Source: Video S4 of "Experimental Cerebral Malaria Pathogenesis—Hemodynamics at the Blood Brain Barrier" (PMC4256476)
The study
The authors film small blood vessels in the brain cortex of living, anaesthetised young CBA/CaJ mice through a craniotomy. They compare mice infected with Plasmodium berghei ANKA, which develop experimental cerebral malaria, with mice infected with P. yoelii 17XL (PyXL), which reach very high parasite loads without neurological signs, and with uninfected mice.

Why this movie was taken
It is the PyXL case in a set of movies of blood flow in cortical vessels. PyXL mice were imaged on day 5, with parasitemia above 50%. Evans blue, injected intravenously, shows the vessel lumen (red). Blood cells are not stained and appear dark; cells moving fast relative to the confocal scan look distorted or streaked. The caption says a cortical postcapillary venule is shown; several vessels are in view and none is labelled. Single panel, 50 frames; the printed clock runs from 0.00 to 79.87 s, about 1.6 s per frame. Scale bar 20 µm.

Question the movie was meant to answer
How do blood cells move through the cortical vessels of a PyXL-infected mouse, and how much of the vessel width does the flow use?

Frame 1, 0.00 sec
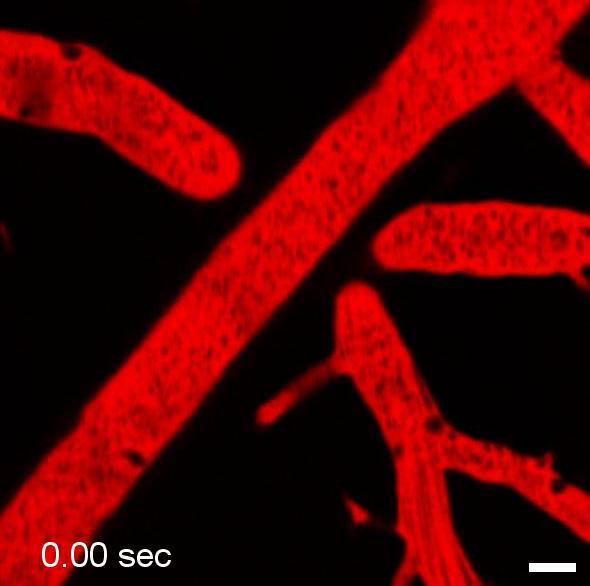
These are vessels of the mouse cortical microcirculation, where capillary blood drains into postcapillary venules and then into wider veins. A thin endothelium with tight junctions, backed by pericytes and astrocyte endfeet, forms the blood-brain barrier. Evans blue binds plasma albumin, so it marks plasma, and blood cells appear as dark gaps in it; infected and uninfected red cells cannot be told apart. In P. berghei ANKA cerebral malaria, other work links neurological signs to leukocytes adhering in venules and narrowing the lumen left for flow (PMC4222339). The PyXL mouse tests whether a parasitemia above 50% is enough by itself to obstruct these vessels.

At the start, the vessels appear open. Small dark specks, probably red cells distorted by the scan, are spread across almost the full width of the main vessel, roughly 35–40 µm. In the lower branching vessel the marks are drawn out into lengthwise streaks, a sign of moving cells whose length depends on cell speed and direction relative to the scan, so it does not by itself mean rapid flow. A few larger, rounder dark bodies, about 6–8 µm, lie against the wall, including one at the branch point. They are probably leukocytes, but one frame cannot show whether they adhere, roll or are passing. They leave most of the lumen free. The surrounding tissue is dark, so no obvious albumin leak is visible. The rounded vessel ends are probably where vessels leave the focal plane, not blockages.

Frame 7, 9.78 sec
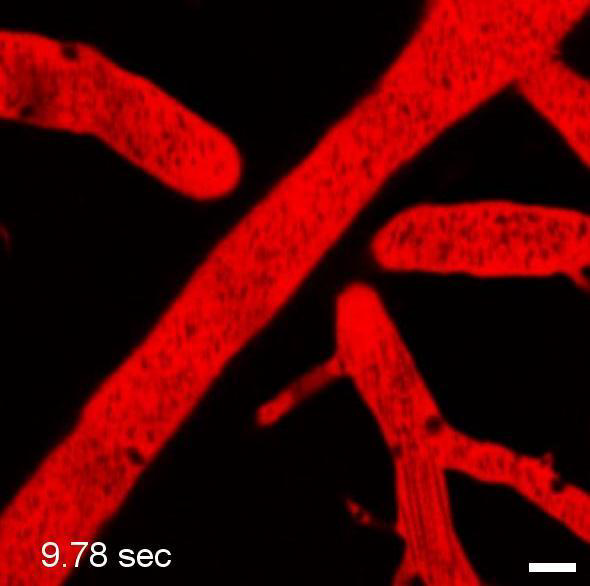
Blood keeps flowing through all the larger vessels while a few cells at the wall stay put, but in the smallest vessel in view a blood cell stalls. In the short capillary segment beside the lower branching vessel, plasma filled the lumen until 6.52 s; from 8.15 s a dark, cell-sized gap about 4 µm wide splits it, and the gap is still in the same place at 9.78 s. A red cell or leukocyte is probably held there.

In the main vessel the fine dark pattern of red cells is different in every scan and still reaches close to both walls. The lower branching vessel keeps its lengthwise streaks; their reach and strength vary between scans.

The larger round bodies, in the main vessel, at the branch point and in the side branch, shift by no more than about 0.5 µm in 10 s. Free flow is ruled out, and so is rolling, which in brain venules during P. berghei ANKA infection runs at about 5–23 µm per second (PMC4102563). They are therefore probably adherent leukocytes, held by endothelial adhesion molecules this movie cannot show. They are sparse, and the larger vessels show no visible standstill. Vessel width is unchanged, and no dye leak appears.

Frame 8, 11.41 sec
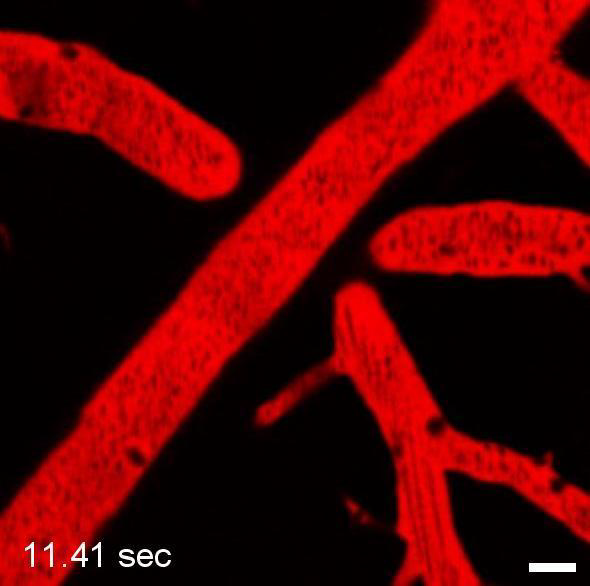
Flow continues without a visible pause in the larger vessels, while the cell in the short capillary segment beside the branching vessel stays where it stalled, with plasma on both sides of it. That capillary is therefore briefly held up while its neighbours run freely.

The side capillary, about 8 µm wide, changes its pattern: its tip stays filled with plasma, while the stretch near its mouth, evenly filled at the previous scan, is now dimmer. A red cell or short train of cells may have entered there, so this capillary may be perfused too, though two scans cannot give speed or direction.

In the main vessel the red-cell pattern is again completely replaced and still spans nearly the full width. Its specks, about 2–3 µm, are smaller than a mouse red cell (about 6 µm), as expected when cells move fast against the scan. Streaks now also appear near the upper end of the branching vessel. Because cell direction relative to the scan also shapes these marks, streaks there need not mean faster flow than in the main vessel.

The presumed adherent leukocytes have not shifted, and the lumen beside them stays open.

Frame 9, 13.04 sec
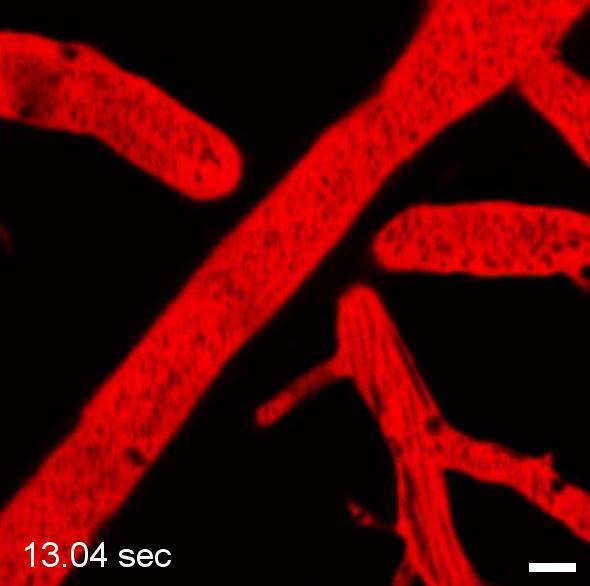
Red cells are moving along the whole width of the lower branching vessel, even close to its wall. Long streaks that were patchy at the last scan now run from its upper end past the fork. Some follow the wall right up to the presumed leukocyte at the branch point. That cell has not moved, so it probably adheres firmly while the blood passes beside it. Any cell-poor plasma layer must be thin here, and no stagnant zone is visible around the cell.

The stronger streaks need not mean a surge in flow, because a modest change in cell speed relative to the scan could produce them. A mouse heart beats several times per second, so a scan lasting most of 1.6 s spans several beats and the change cannot be assigned to one phase of the pulse.

In the main and neighbouring vessels the cell pattern is replaced again, with vessel width unchanged. In the short capillary segment beside this vessel, the stalled cell still divides the plasma, now for at least 5 s.

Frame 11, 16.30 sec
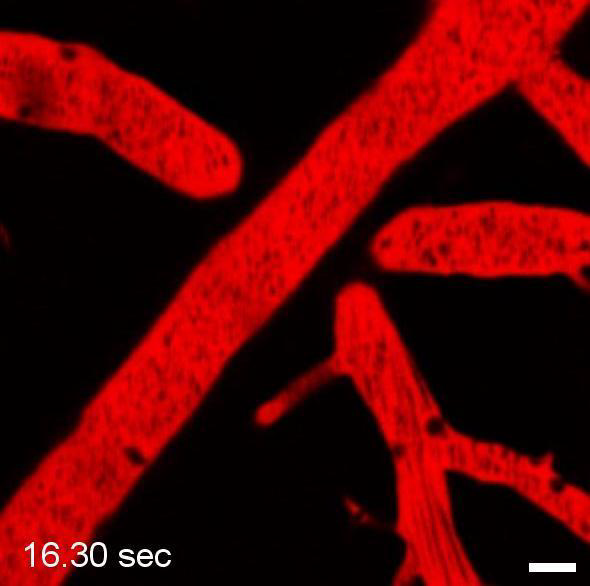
Flow continues with no visible stop in the larger vessels, while the cells held at the wall stay where they were. Red-cell streaks in the lower branching vessel fade at mid-interval, then return in part, strongest below the fork. Near its upper end they give way to short specks. Because streaks come and go between neighbouring scans, they show moving cells but not a steady change in speed. The red-cell pattern in the other large vessels is replaced again, up to the walls.

In the short capillary segment beside the branching vessel, the stalled cell is still in place, so this capillary has been held up for about 8 s.

Opposite the branch-point leukocyte, a smaller round body of about 5–6 µm is now sharp at the wall. A fainter mark has been at the same place in every scan since 0.00 s, so this is probably a second attached cell seen more clearly, not a new arrival. Even with both present, cells stream between them and the lumen stays open.

The small side capillary remains dimmer along its middle in these scans, which could be cells or depth, so evidence for its perfusion is weak.

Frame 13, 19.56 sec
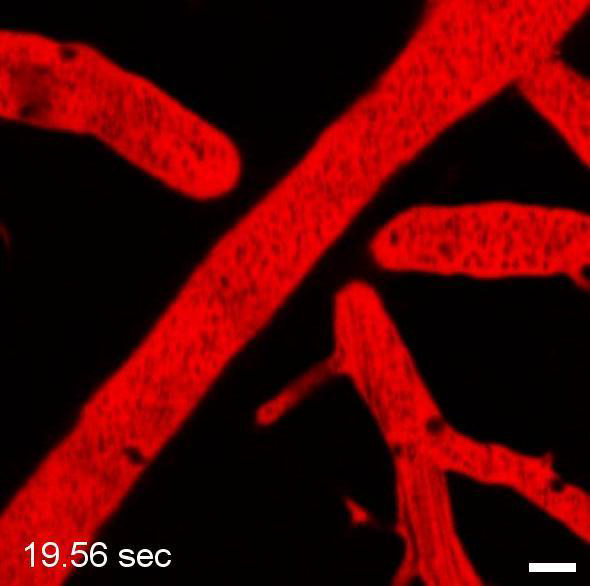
Flow carries on without a visible pause, and the short capillary segment beside the branching vessel reopens. Its stalled cell, seen from 8.15 to 16.30 s, is gone by 17.93 s and plasma fills the lumen at 19.56 s, so the hold-up lasted at least 8 s and then cleared.

Red cells now mark the side of the lower branching vessel that had few streaks before. Above the fork, streaks ran mainly along the wall leading to the branch-point leukocyte; now they run along the opposite wall, down to the smaller round body. Cells therefore travel close to both walls, although this switch probably reflects sampling by the scan rather than a redirected stream.

The smaller body has held its place for nearly 20 s, with its outline fading and sharpening, which favours an attached cell moving slightly in and out of focus. The branch-point leukocyte also stays put, and cells keep passing both.

In the upper neighbouring vessel, a diffuse dark patch persists while the specks around it change. It could be a shadow from overlying tissue or out-of-focus cells at the wall; a local slowing cannot be excluded. Vessel widths are unchanged and no dye leak appears.

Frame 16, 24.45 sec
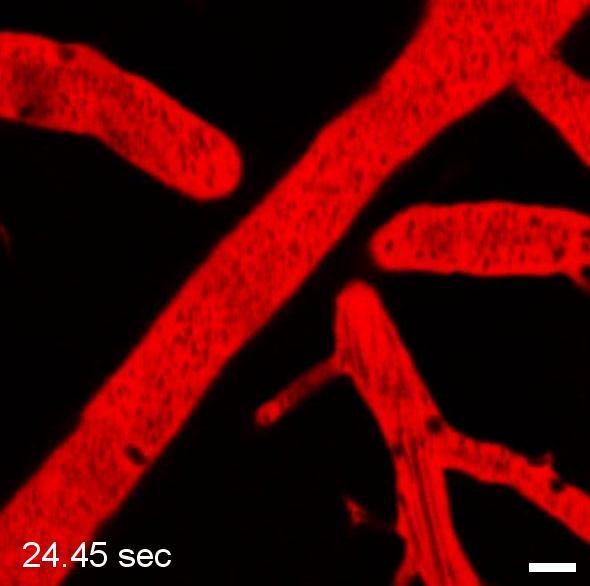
Blood keeps flowing in every larger vessel, and after more than 24 s the attached cells separate into fixed and slowly moving ones. At the branch point, the leukocyte and the smaller body opposite keep the same place and spacing. The dark body at the upper wall of the upper neighbouring vessel has shifted almost 2 µm along that wall since 0.00 s, away from the rounded end. The tissue has hardly moved, so this is probably a leukocyte starting to crawl.

A dark mark on the same wall next to the smaller fork body at 22.82 s is gone by the next scan, so it was probably a passing cell rather than a new attachment. Streaks in the lower branching vessel move from the wall beside the leukocyte to the lumen below the fork, again showing cells across most of the width, but not a measurable change in speed.

In the upper neighbouring vessel, briefly visible curved streaks follow its rounded end at 22.82 s. Moving cells there fit a vessel bending out of focus and argue against a blind, stagnant end. Its diffuse dark patch persists and remains unexplained.

The side capillary's mottled pattern has changed, with a dark mark at its tip, which modestly favours red-cell passage. No narrowing or dye leak appears.

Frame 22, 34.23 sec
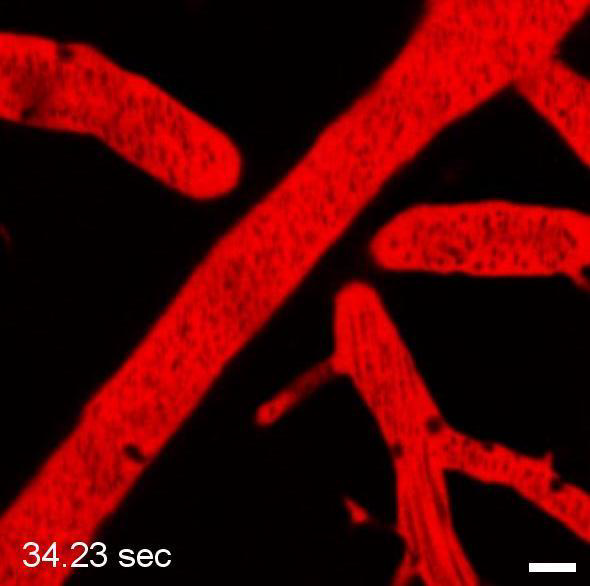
The system is essentially steady: red cells keep streaming through the larger vessels while one attached cell creeps and others hold on. In the main vessel the red-cell pattern is new in every scan and still reaches close to both walls, with the lumen no narrower. Streaks in the lower branching vessel shift among its middle, either wall and the stretch below the fork, with no trend.

The branch-point leukocyte and the smaller body opposite stay where they were, each now for about 34 s, making firm attachment more likely.

In the upper neighbouring vessel, the body at one wall stays put, so it too is probably an attached leukocyte. The body at the opposite, upper wall has moved another 1 µm, about 3 µm since the start, while the vessel itself has not shifted. It is probably a leukocyte crawling along the endothelium at a few µm per minute. The diffuse patch between them persists while nearby specks change, favouring a fixed shadow or out-of-focus attached cells over a brief local slowing. No dye leak is apparent.

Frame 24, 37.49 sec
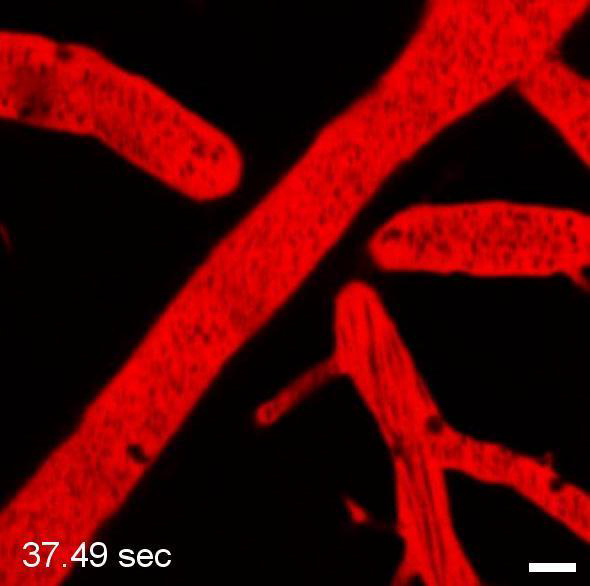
The circulation remains steady: red cells keep moving through the larger vessels. In the vessel beside the main one, near the upper end of the branching vessel, a tight group of dark cells appears at the rounded end at 37.49 s, where only scattered specks lay before. In the upper neighbouring vessel, the marks at the rounded end also change with each scan. Blood therefore reaches both ends, which supports vessels turning out of the focal plane rather than plugged lumens.

In the branching vessel, streaks run along the wall right past the smaller body at the fork, blurring its outline at 37.49 s; it remains in place. The leukocyte opposite is unmoved. In the main vessel, the wall-bound dark body has shifted about 2 µm along the wall since the start. The fork cells have not moved with it, so tissue motion does not explain this and the cell is probably crawling, as is the one at the upper wall of the neighbouring vessel. Its two-lobed outline could be two touching cells or one deformed leukocyte. No narrowing or dye leak is visible.

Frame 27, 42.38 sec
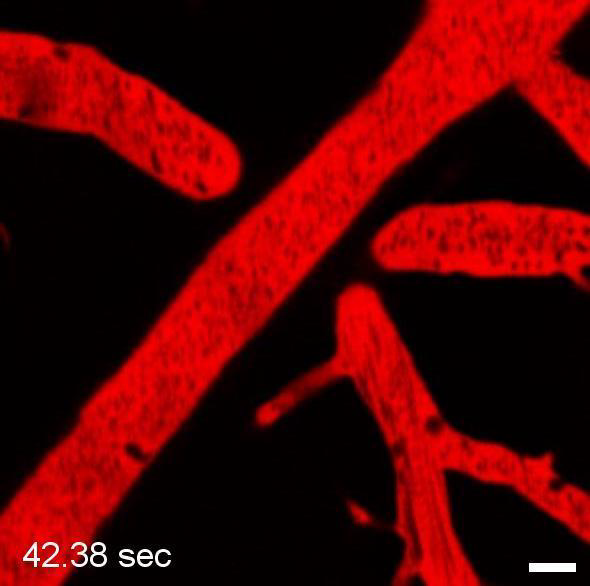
Flow continues unchanged, and this interval shows again that the vessel ends are perfused. The tight group of cells at the rounded end beside the main vessel has dispersed by the next scan, leaving a different arrangement each time, so those cells were passing through rather than lodging there. In the upper neighbouring vessel, two elongated dark bodies, about 4 and 8 µm long, newly appear along the wall near its rounded end at 42.38 s. They were absent one scan earlier; passing cells are more likely than new attachments, but one scan cannot decide.

In the branching vessel, streaks hug both walls near the fork, then mainly the wall leading to the leukocyte, and finally become finer and weaker. That again reflects sampling of moving cells, not a demonstrated slowing. The smaller body at the fork is still in place, so the streaks passing it have not detached it. The main vessel's two-lobed body stays joined and lies about 2 µm from where it started. The body at the upper wall of the neighbouring vessel has crept further, to about 4 µm. Lumens stay wide and no dye leak appears.

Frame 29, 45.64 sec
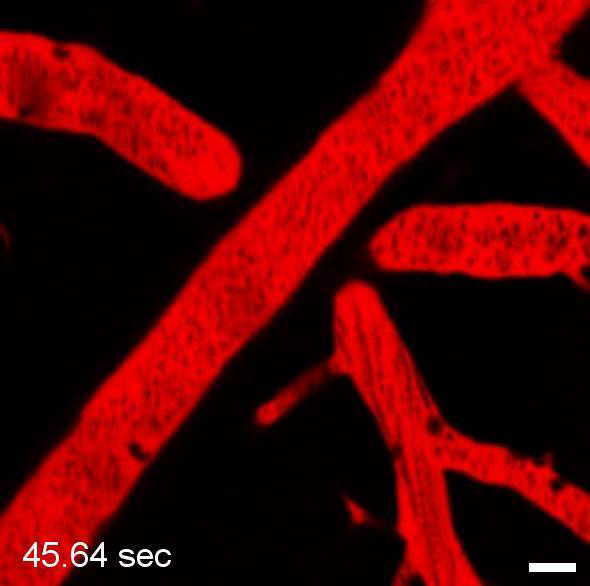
The two elongated bodies that appeared near the rounded end of the upper neighbouring vessel have gone by the next scan, so they were passing cells, not new attachments. Moving streaks replace them at 44.01 s, and at 45.64 s that end holds mostly plasma. Red cells there arrive unevenly, as expected in a perfused vessel.

In the lower branching vessel, streaks first favour the wall leading to the branch-point leukocyte. At 45.64 s they span almost the full width, from the upper end past the fork. A single scan now shows what I had pieced together from several: moving cells use nearly the whole lumen, including beside the attached cells. It still does not show a rise in speed.

The leukocyte stays in place. The main vessel's two-lobed body has crept about 2.5 µm along the wall since the start, and its outline changes slightly, which could be deformation as it crawls under flow or a small focus shift. Vessel widths are steady, with no visible dye leak.

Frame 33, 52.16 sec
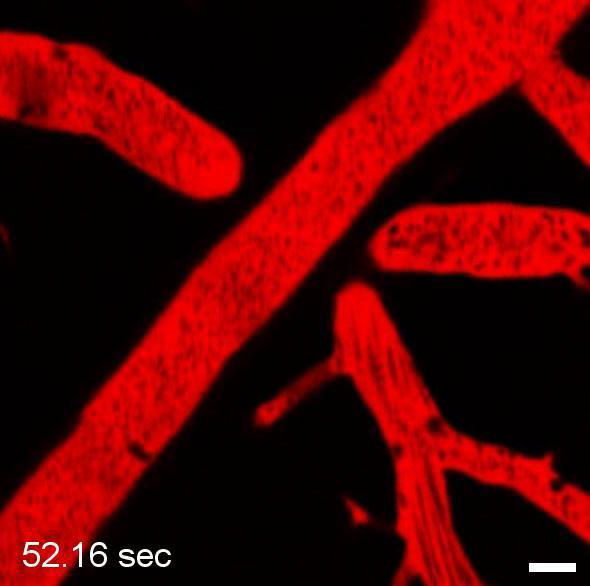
The circulation stays in the same steady state: red cells stream past sparse cells at the wall. After the nearly full-width streaks at 45.64 s, those above the fork shift toward the smaller body's wall, thin out by 48.90 s, then spread across most of the lumen again. Because streaks persist below the fork while they are weak above it, the thinning is probably uneven sampling by the scan, not a pause in flow.

Red cells also keep reaching the rounded vessel ends. In the upper neighbouring vessel, several elongated cells gather there at 47.27 s and the end is mostly plasma by 52.16 s, when a new group appears at the end beside the main vessel.

The branch-point leukocyte and the smaller body opposite have now held for over 52 s, so firm attachment remains likely. The main vessel's two-lobed body looks more bar-like, through deformation or focus, and has advanced about 3 µm along the wall since the start, so it stays attached but probably crawls. Lumens remain wide, with no visible dye leak.

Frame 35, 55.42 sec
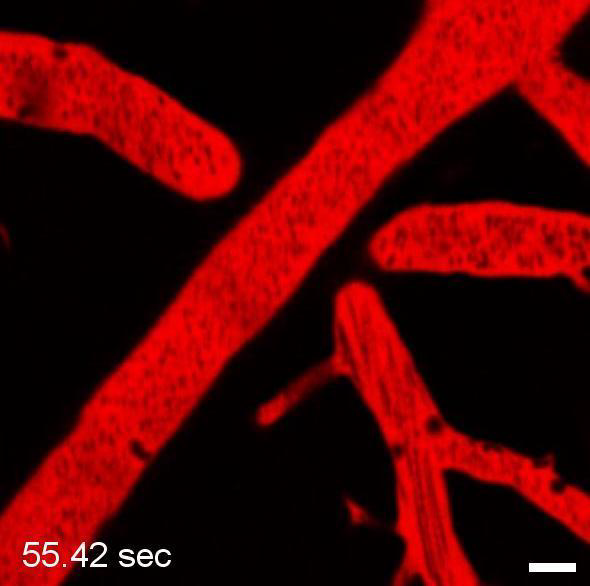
Flow stays steady, and each vessel keeps its own pattern of moving cells. The branching vessel still gives long streaks, the main vessel still gives fine specks, and in the side branch beyond the fork the cells appear as short, separate marks. Since this contrast has lasted, each vessel's flow direction and typical speed are probably stable. Cells moving along with the scan's line-by-line advance look stretched and those moving against it look compressed, so the patterns cannot rank the vessels by speed.

Above the fork, streaks now also run along the wall past the side capillary's mouth. That capillary's tip holds a clear dark mark at 53.79 s and is filled with plasma at 55.42 s, as if a red cell had passed. Red cells reach the upper neighbouring vessel's rounded end again after it held mostly plasma at 52.16 s, while the group beside the main vessel has dispersed.

The main vessel's two-lobed body, bar-like before, looks curved and two-lobed again, so that change was reversible, through focus or mild deformation; it keeps edging along the wall, now about 3.4 µm from its start. The leukocyte and the smaller body at the fork hold. Lumens stay wide, with no visible leak.

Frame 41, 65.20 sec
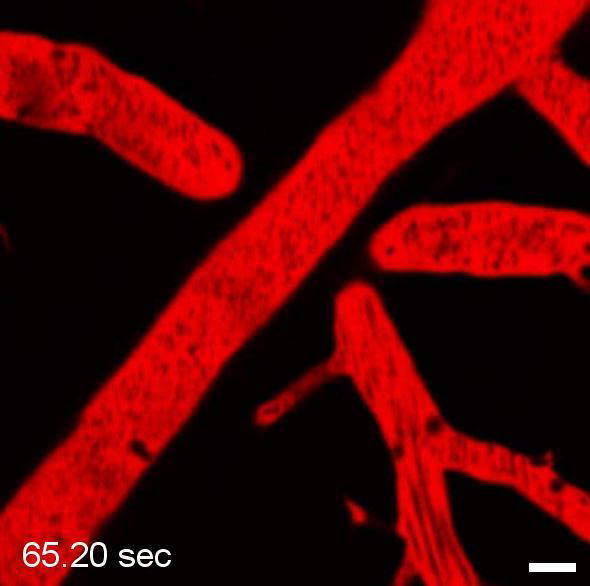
The venules stay in steady flow, and the side capillary adds to the evidence that it is perfused. Its far end shows dark bars alternating with plasma at 57.05 s, is more evenly bright over the next scans, and holds a dark centre rimmed by plasma at 65.20 s. Similar marks have come and gone at its tip since early in the movie, at changing places, so red cells are probably passing there, intermittently or one by one, although focus could contribute and speed and direction remain unknown.

In the branching vessel, red-cell streaks above the fork move from the capillary's side to the wall leading to the leukocyte, then become finer at 65.20 s while strong streaks persist below the fork, so flow has not paused. Cells in the side branch now appear as short bars across the lumen, still a scan-shaped sign of motion.

The branch-point leukocyte and the smaller body opposite have held for 65 s, consistent with firm adhesion. The main vessel's two-lobed body has crept about 4 µm along its wall since the start, and the upper neighbouring vessel's upper-wall body about 5 µm, so these two are probably crawling. None visibly narrows the moving column to a small part of the lumen, and no dye leak appears.

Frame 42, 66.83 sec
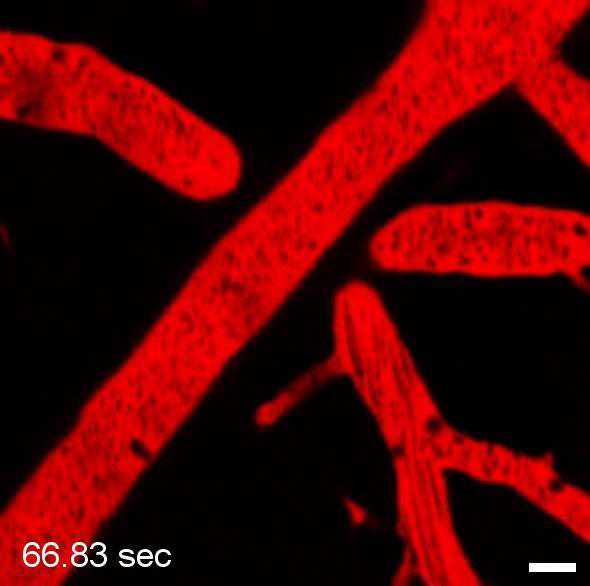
Flow continues, and one scan later the side capillary's far end has changed again: the dark centre rimmed by plasma is gone and the tip is evenly filled. A red cell has probably moved on. The branch-point bodies show no comparable focus change, which modestly favours cell passage, but the capillary's middle stays dim and its speed remains unknown.

Above the fork, red-cell streaks that were fine at 65.20 s are strong again, running past the capillary's mouth and also nearer the leukocyte's side. Since streaks below the fork never disappeared, the earlier weakness was probably scan sampling, not slowing. In the side branch, bars across the lumen have given way to irregular specks, so cells there are still being replaced, though their shape gives no speed.

The leukocyte, the smaller body opposite and the side branch's round body hold while cells pass. The main vessel's two-lobed body stays at the wall, about 4 µm along from its start; its slow creep is too small to see in one scan. The lumens remain wide, with no visible dye leak.

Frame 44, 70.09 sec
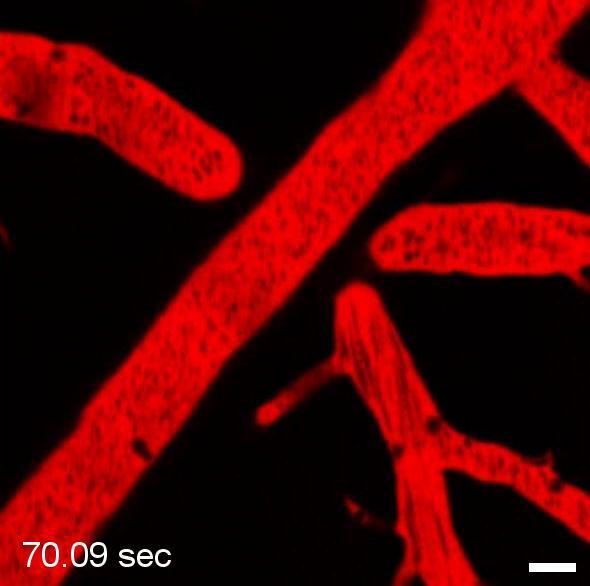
Flow stays steady, and a small vessel again shows a cell occupying its lumen. By 70.09 s the short capillary segment beside the lower branching vessel loses much of its labelled plasma and shows a cell-sized gap between two plasma-filled ends, just where a cell stalled earlier for at least 8 s. A red cell or leukocyte filling the lumen is the likely cause; one scan cannot show whether it is held. At the side capillary's tip only a faint spot is visible at 68.46 s and the tip is filled evenly at 70.09 s, too weak a change to count as a passing cell.

In the main vessel, a loose cluster of dark cells in midstream at 66.83 s is gone by the next scan, so it was carried along rather than lodged. Red cells gather anew at the rounded ends of both neighbouring vessels, and streaks above the fork reach the wall at the capillary's mouth.

The attached cells at the fork and in the side branch hold. The main vessel's two-lobed body is now almost 5 µm from its start, still at the wall and probably crawling. Lumens stay wide, with no visible dye leak.

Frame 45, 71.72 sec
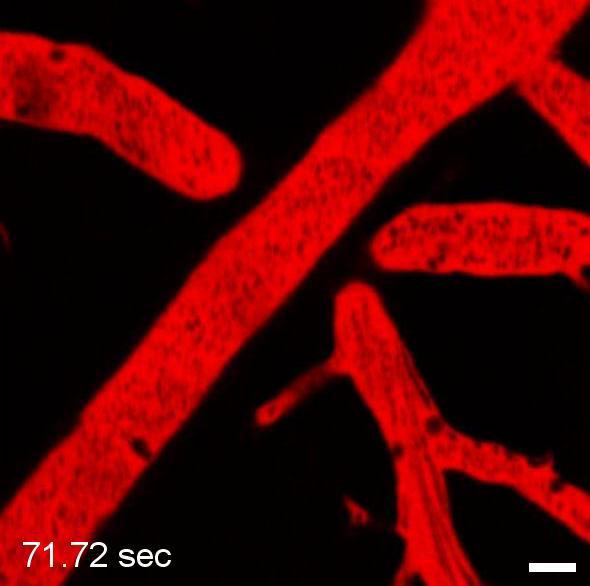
Flow remains steady, and the short capillary segment beside the branching vessel has reopened. It has regained most of its labelled plasma, so the cell that filled it at 70.09 s has moved and did not form a lasting plug; this time the hold-up was shorter than the earlier one of at least 8 s. The side capillary's tip, evenly filled at 70.09 s, shows only a small dark mark in its centre, compatible with a red cell but much weaker than the one at 65.20 s.

Above the fork, the strongest red-cell streaks have moved from the capillary's mouth to the opposite wall, where they run right down to the branch-point leukocyte. Cells therefore still pass close to it, and the switch again probably reflects scan sampling. The cell groups at both rounded vessel ends have dispersed or rearranged.

The attached cells at the fork and in the side branch hold. The main vessel's two-lobed body stays at the wall, almost 5 µm along from its start. No lasting narrowing or dye leak is visible.

